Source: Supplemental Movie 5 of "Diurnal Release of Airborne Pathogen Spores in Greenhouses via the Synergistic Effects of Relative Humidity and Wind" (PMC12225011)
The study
The authors study how air humidity and wind relate to the spread of plant-pathogenic fungal spores in greenhouses. Their main species is Corynespora cassiicola, the cause of cucumber target leaf spot. They film spores under the microscope, measure how strongly they are attached, and test their dispersal in a wind tunnel.

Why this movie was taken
It is one of several movies of other fungi, made for comparison with C. cassiicola. It shows Alternaria alternata (also called A. tenuis in the text), whose dark spores form simple or branched chains carried on hyphae. It is a single light-microscope view, with no fluorescent marker described. Relative humidity is lowered during filming. For C. cassiicola, the fungus grew on a small agar block in a sealed acrylic box and calcium chloride was added as a desiccant; the same setup is likely here but is not stated. The red circle is an overlay marking an area. No clock, humidity reading or scale bar is visible in the frames supplied; frame interval and scale are unknown.

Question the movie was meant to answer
What, if anything, happens to the spores, chains and hyphae of this fungus as the surrounding air becomes drier?

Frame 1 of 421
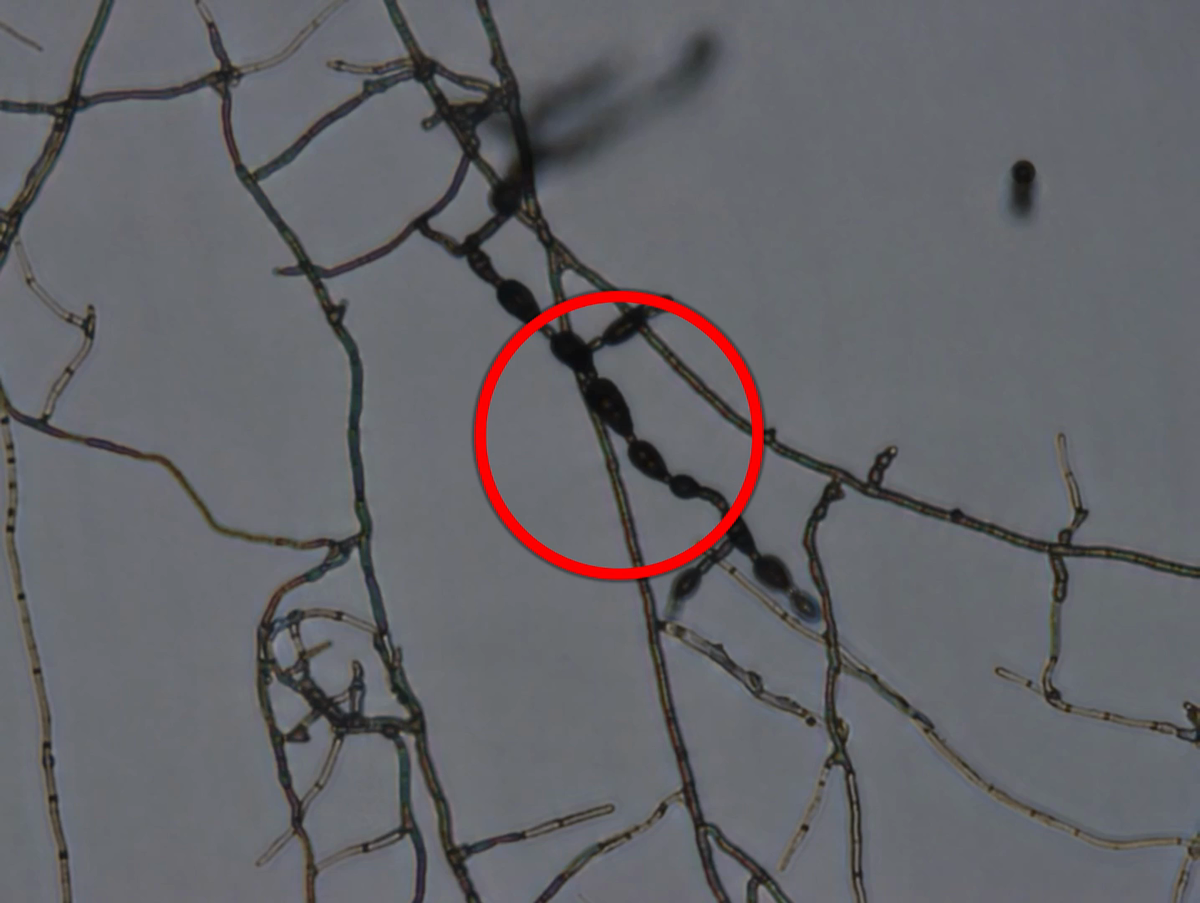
The colony of *Alternaria alternata* has built its dispersal apparatus: a branched chain of dark conidia carried among a web of septate hyphae. In this genus, a conidiophore makes the first spore, and each spore then buds the next from its tip, so the youngest lies farthest out. The chain here fits that pattern: dark, swollen conidia lead outward to a smaller, paler one at the free end, probably still immature. At least two side branches show that some cells have budded at more than one point. Melanin in the walls probably supplies much of the contrast and, from other work, stiffens spores and protects them from drying and UV. The paler hyphae are probably younger or less melanised.

Narrow necks join neighbouring conidia, and these are the likely weak points. Drying could draw water from walls and cytoplasm, making hyphae shrink, collapse or twist, which might swing the chain or strain its necks. The experiment asks whether any of this happens, and whether spores come loose.

For now the circled chain is connected, its conidia are plump, and the hyphae show no obvious widespread collapse, though this frame alone cannot give the humidity. The blurred dark structures nearby are probably chains rising out of focus; the isolated round body could be a detached spore or one seen end-on.

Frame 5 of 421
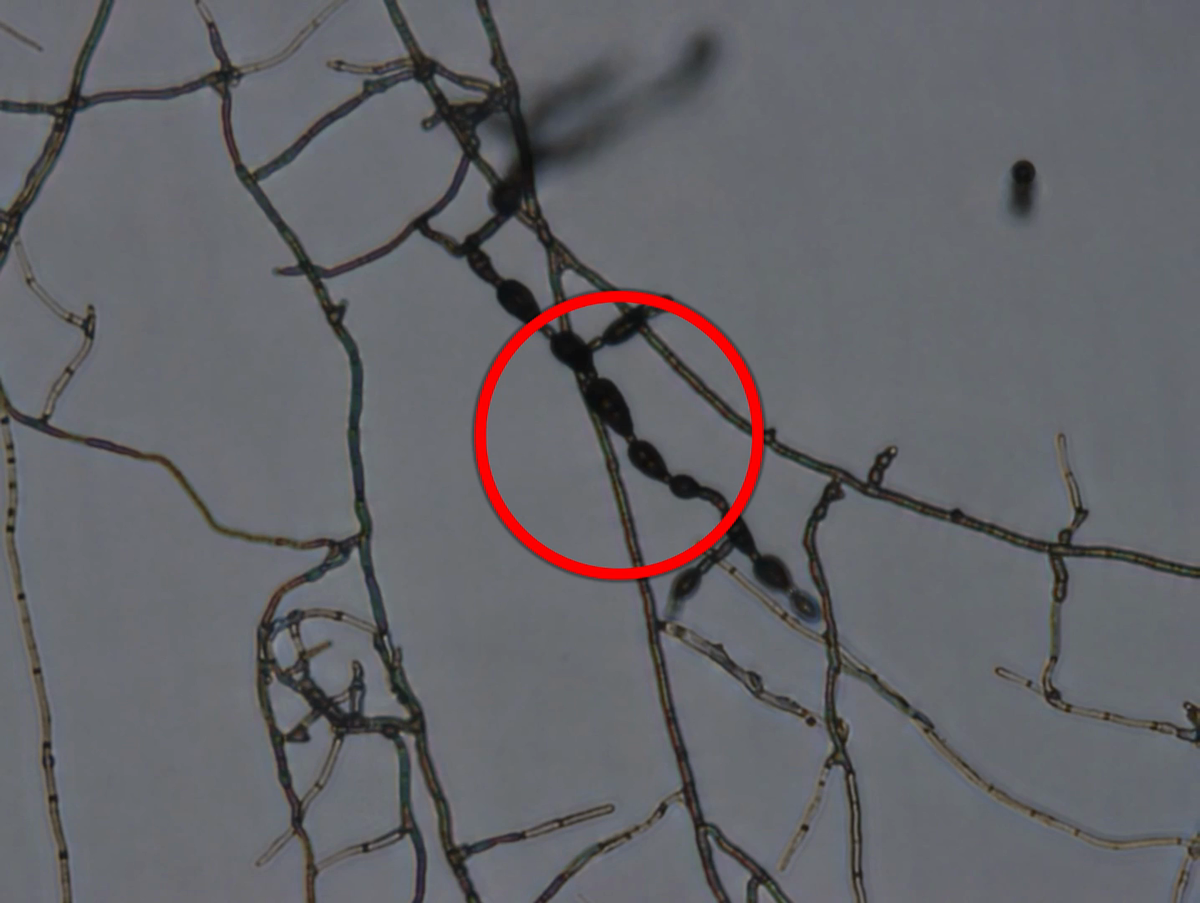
The colony holds still over this interval: every conidium in the circled chain keeps its outline and its place, the narrow necks stay joined, and neighbouring hyphae neither narrow, bend nor twist. The out-of-focus chains, which probably stand free in the air, also keep their pose, so no visible drying movement or air current is swinging them.

This stillness gives a baseline but cannot show that the fungus resists drying. The air may not yet have become much drier, or water may be leaving the cells without enough shrinkage to see; with humidity and frame interval unknown, the frames cannot separate these. The isolated round body also stays put, so it is not drifting in the air. It could be a spore resting on a surface or an upright chain seen end-on, as its blurred tail hints.

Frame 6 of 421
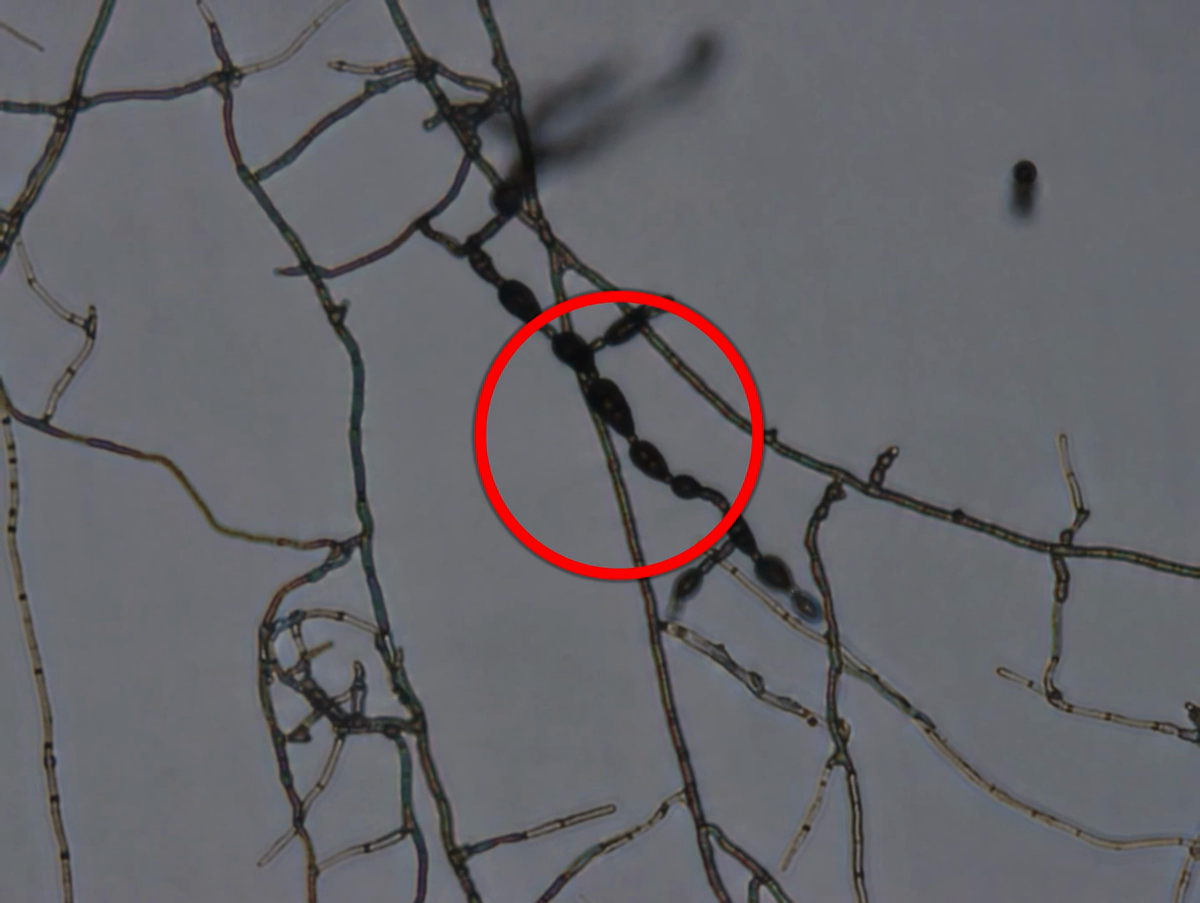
The colony still shows no clear response to drying. The conidia in the circled chain stay plump and joined at their narrow necks, both side branches remain attached, and the pale terminal spore is still in place. The chain's position differs by barely a hair from the last frame, and the isolated round body shows a similarly tiny offset, so this is more likely slight stage drift than a twisting conidiophore. Only a shift that keeps building in the chain relative to the hyphae beneath it would point to drying strain.

The supporting hyphae keep their width and course, giving no sign that water loss has collapsed the cells carrying the chain. One frame step is too short to judge resistance to dry air, so the baseline simply extends: no spore has visibly come loose.

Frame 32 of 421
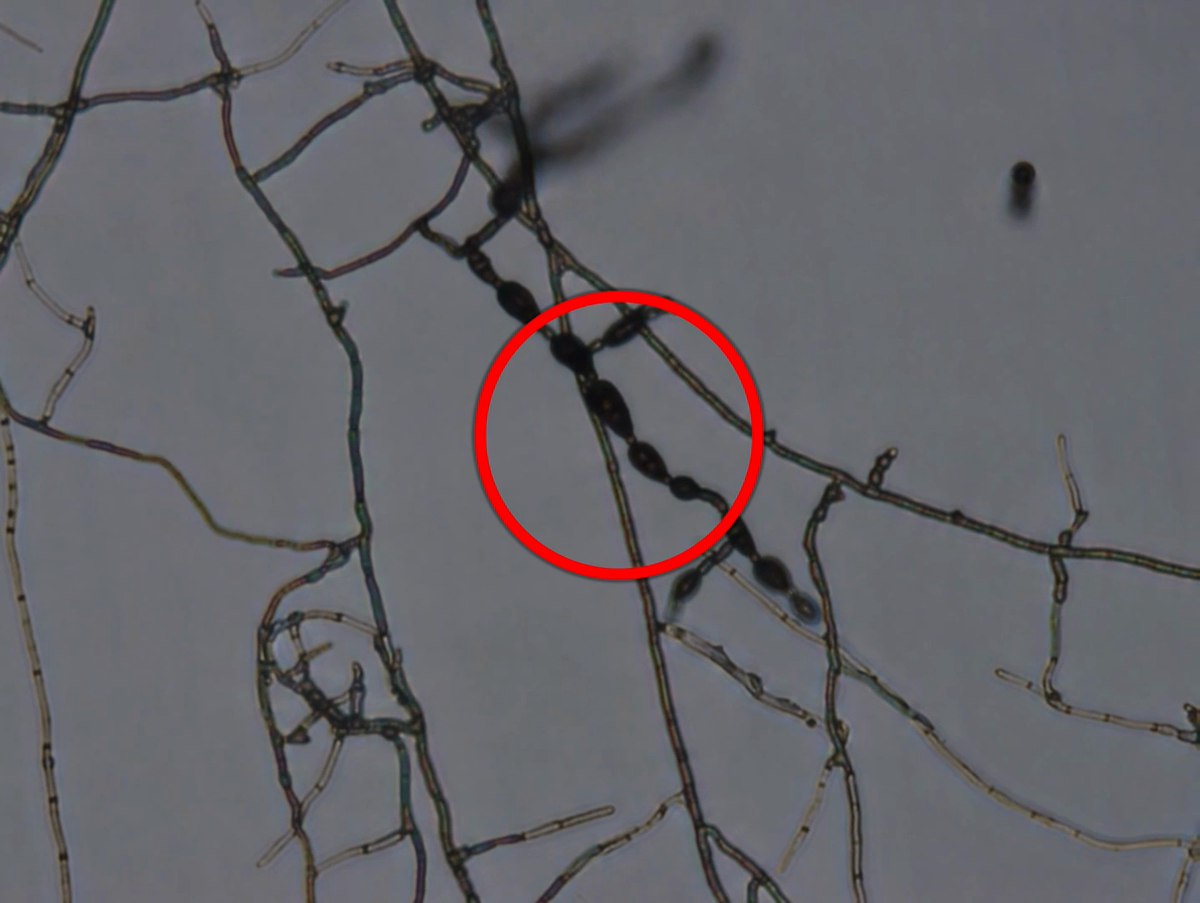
The colony still carries its spores without a visible response to drying. Across a longer stretch than before, the circled chain keeps its bends, its conidia stay plump, and every neck and both side branches remain joined. The chain and the hyphae beneath it shift by about the same tiny amount, so the chain has not built up a twist or swing of its own, which favours the earlier reading of slight drift.

The thin, pale hyphae are a useful comparison: with probably less melanin in their walls, they might be expected to shrivel before the dark conidia, yet they keep their width and course. Either the air around the colony has not dried much yet, or water drawn from the medium is replacing what the cells lose, keeping them turgid. The frames cannot tell these apart. No conidium has visibly come loose, and the isolated round body holds its place.

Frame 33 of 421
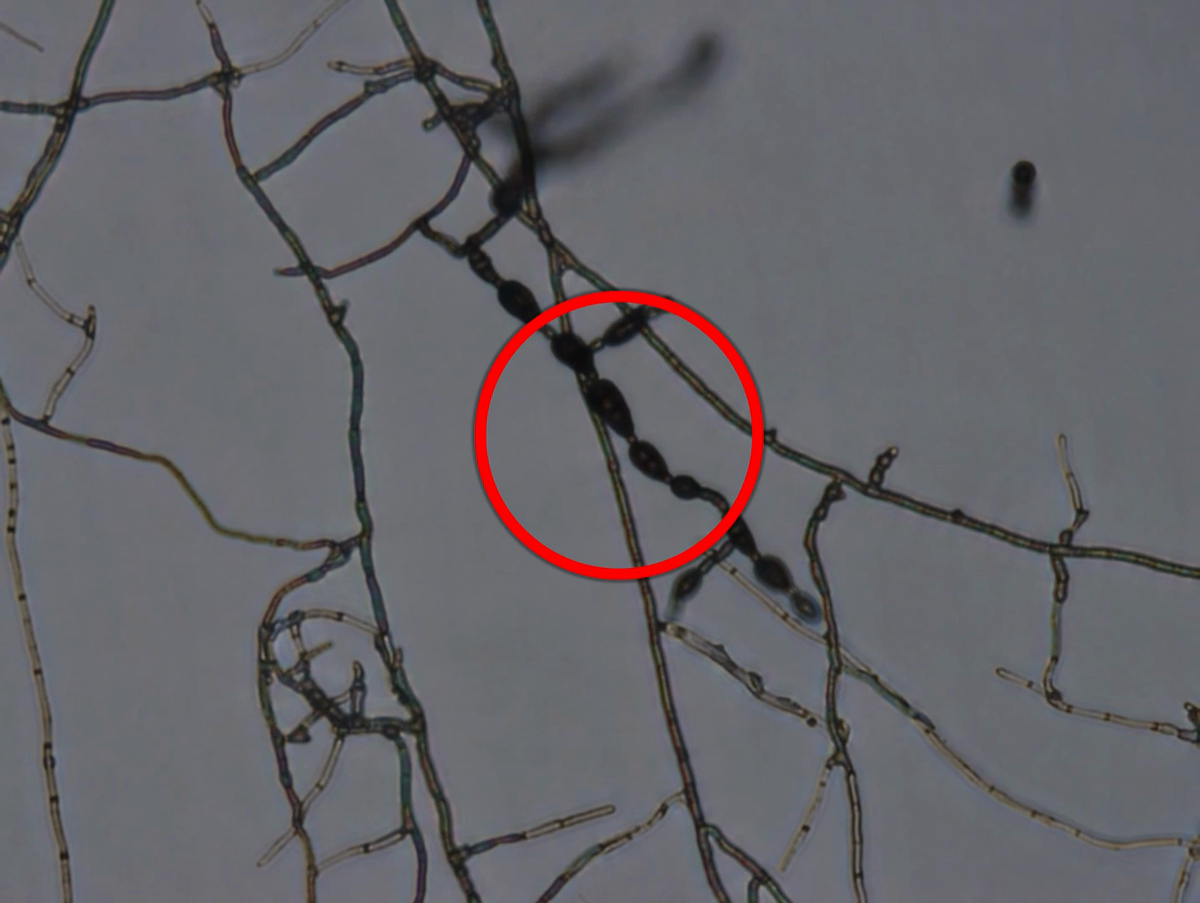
The colony does not visibly change over this single frame step. Every conidium in the circled chain keeps its swollen outline, the necks and both side branches stay joined, and the supporting hyphae hold their width and course. The chain and its surroundings differ only by the same hair's breadth as before, so the chain has not swung or twisted relative to the mycelium.

This tells us only that no sudden event happened here: no neck snapped and no hypha abruptly collapsed. Slow water loss could still be under way, because stiff, probably melanised walls can hold a spore's shape while some water leaves, and strain at a neck need not show until it gives way. Attachment and plumpness therefore cannot yet be read as resistance to dry air.

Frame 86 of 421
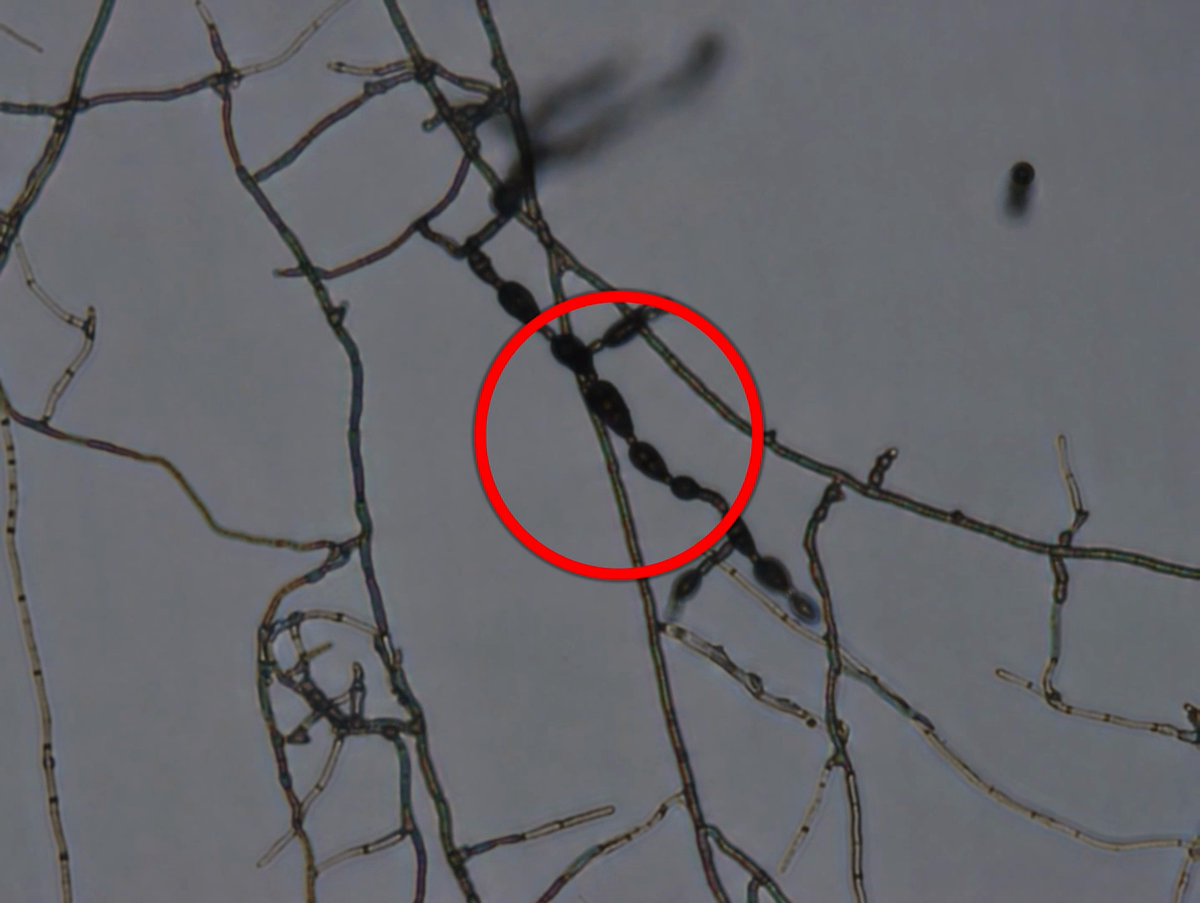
The colony keeps its spores through this longer interval, but its free-standing parts begin to move slowly. The main conidia of the circled chain stay plump, its necks and both side branches remain joined, and even the thin, pale hyphae keep their width and course, so no cell has visibly collapsed.

The clearest change is in the isolated round body: its blurred tail turns by about 7°, steadily rather than in one jump, while the anchored hyphae stay in place. The tip of the out-of-focus aerial chain creeps outward over the same interval, by less than a tenth of a conidium's width. Shared stage drift would not turn one structure and stretch out another. A tail turning about a nearly fixed round end fits an upright chain seen end-on, whose stalk is starting to twist or tilt.

Some dark hyphae also change tint slightly, as a small thinning of their walls or surface film could cause, although slow defocus could do the same. Early water loss is the likely common cause, but the movements are small and the necks bear them.

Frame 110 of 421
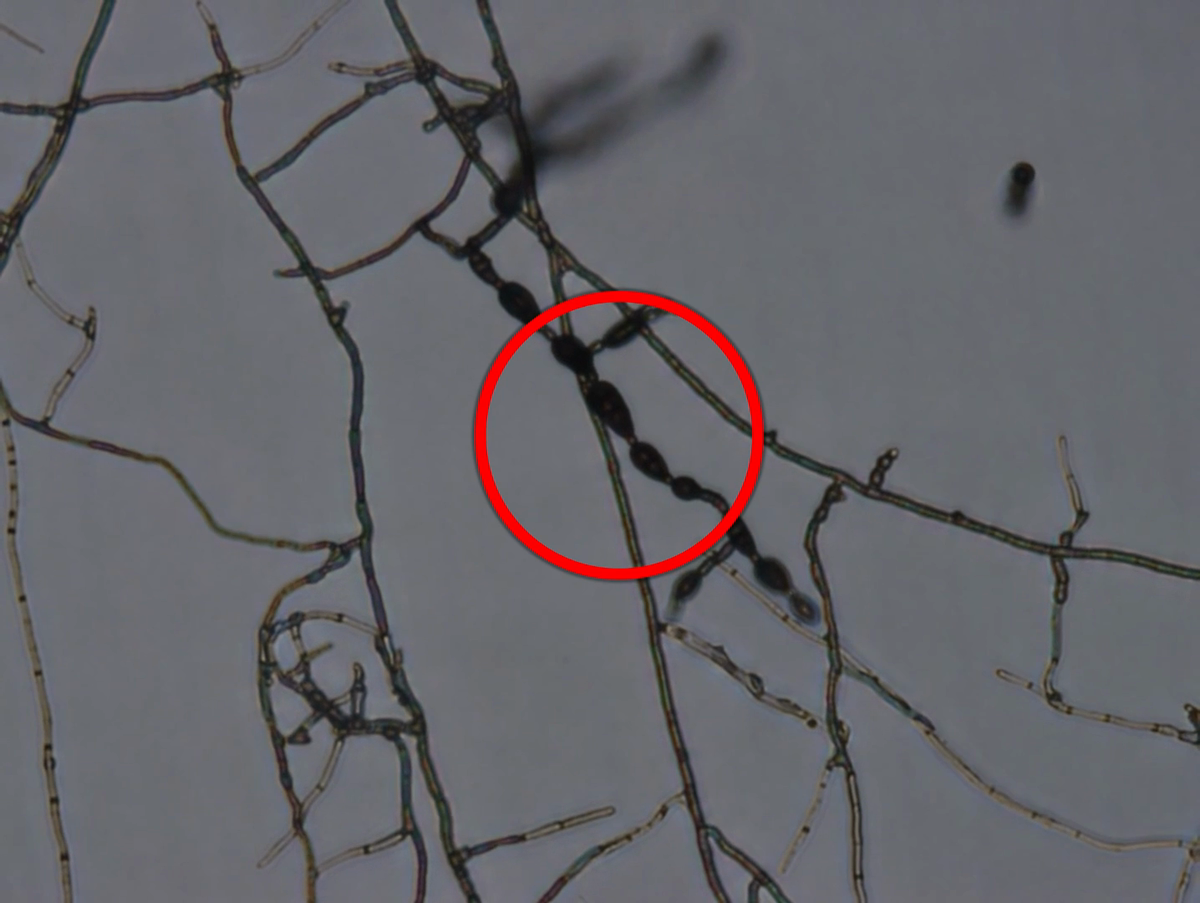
The colony still holds all its spores a quarter of the way through the movie: the circled chain keeps its bends, plump conidia, joined necks and side branches, and the thin, pale hyphae hold their width and course.

The slow movement of the free-standing parts continues, however. The isolated body's tail turns about another 3° in the same direction, roughly 10° in all since the start, and the aerial chain's tip creeps slightly farther outward. A one-way drift that keeps building while the anchored hyphae stay put fits stalks that are slowly losing water better than air currents, which would sway them to and fro. The tints of several dark hyphae also go on shifting, although their walls stay smooth and parallel.

If drying is twisting or tilting the cells that carry these chains, their free ends should show it first, because a small rotation at the base becomes a larger swing at the tip. The circled chain moves much less, perhaps because it lies against hyphae that steady it.

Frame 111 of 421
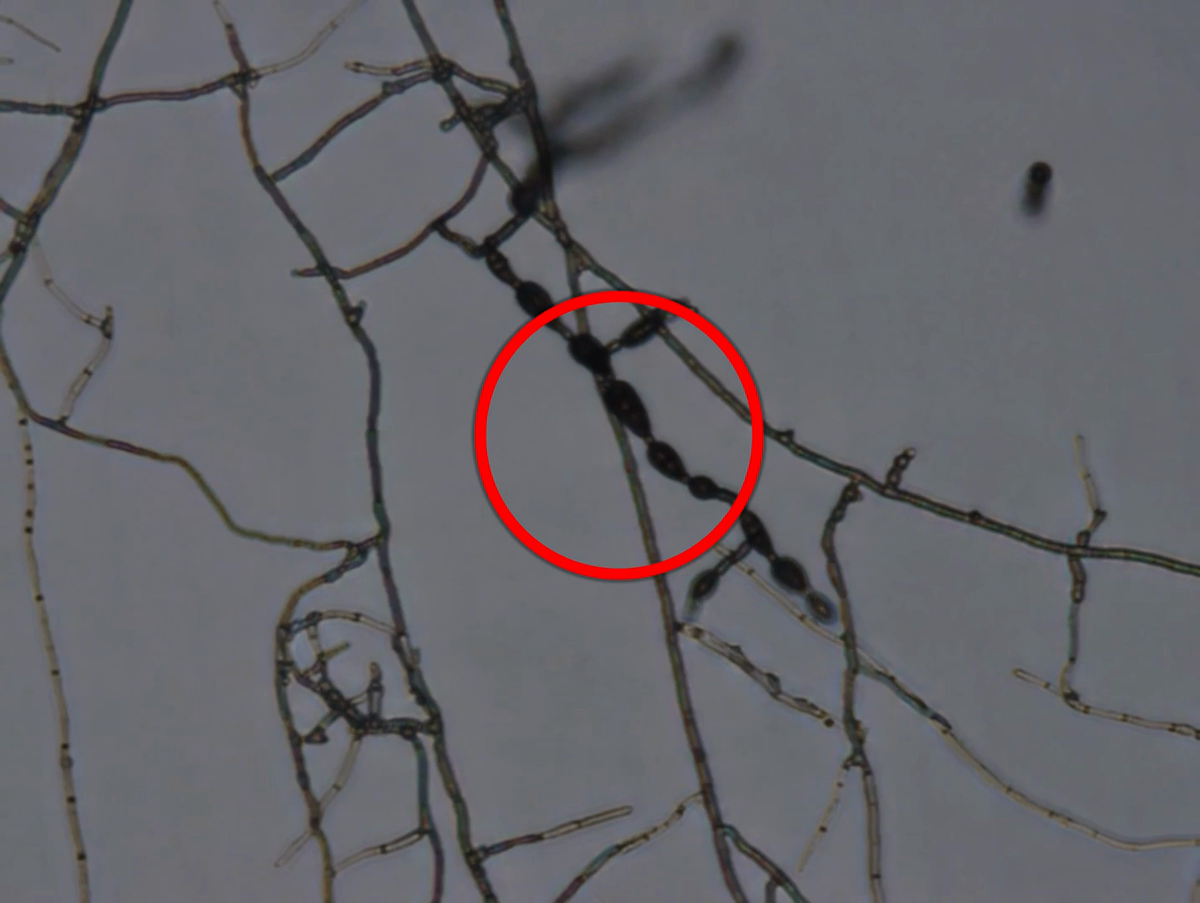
The colony shows no clear drying response, even though everything jumps in one step. The circled chain, the hyphae beneath it, the distant mycelium, the isolated round body and the free-standing aerial chain all shift sideways together by nearly the same amount. Hyphae anchored in the medium and chains standing in air would not respond so alike to water loss or a puff of air, so the stage or sample was probably nudged, or the recording was cut here. The circle is a fixed overlay, so the chain only seems to move within it.

Allowing for that shift, the chain keeps its bends, its conidia stay plump, and its necks and both side branches stay joined. The pale terminal conidium and the upper side branch's tip look crisper, which fits a small refocus better than new growth or wall shrinkage. If a knock caused the jump, the necks survived it, but any skipped time is unknown, and this says little about how drying affects attachment.

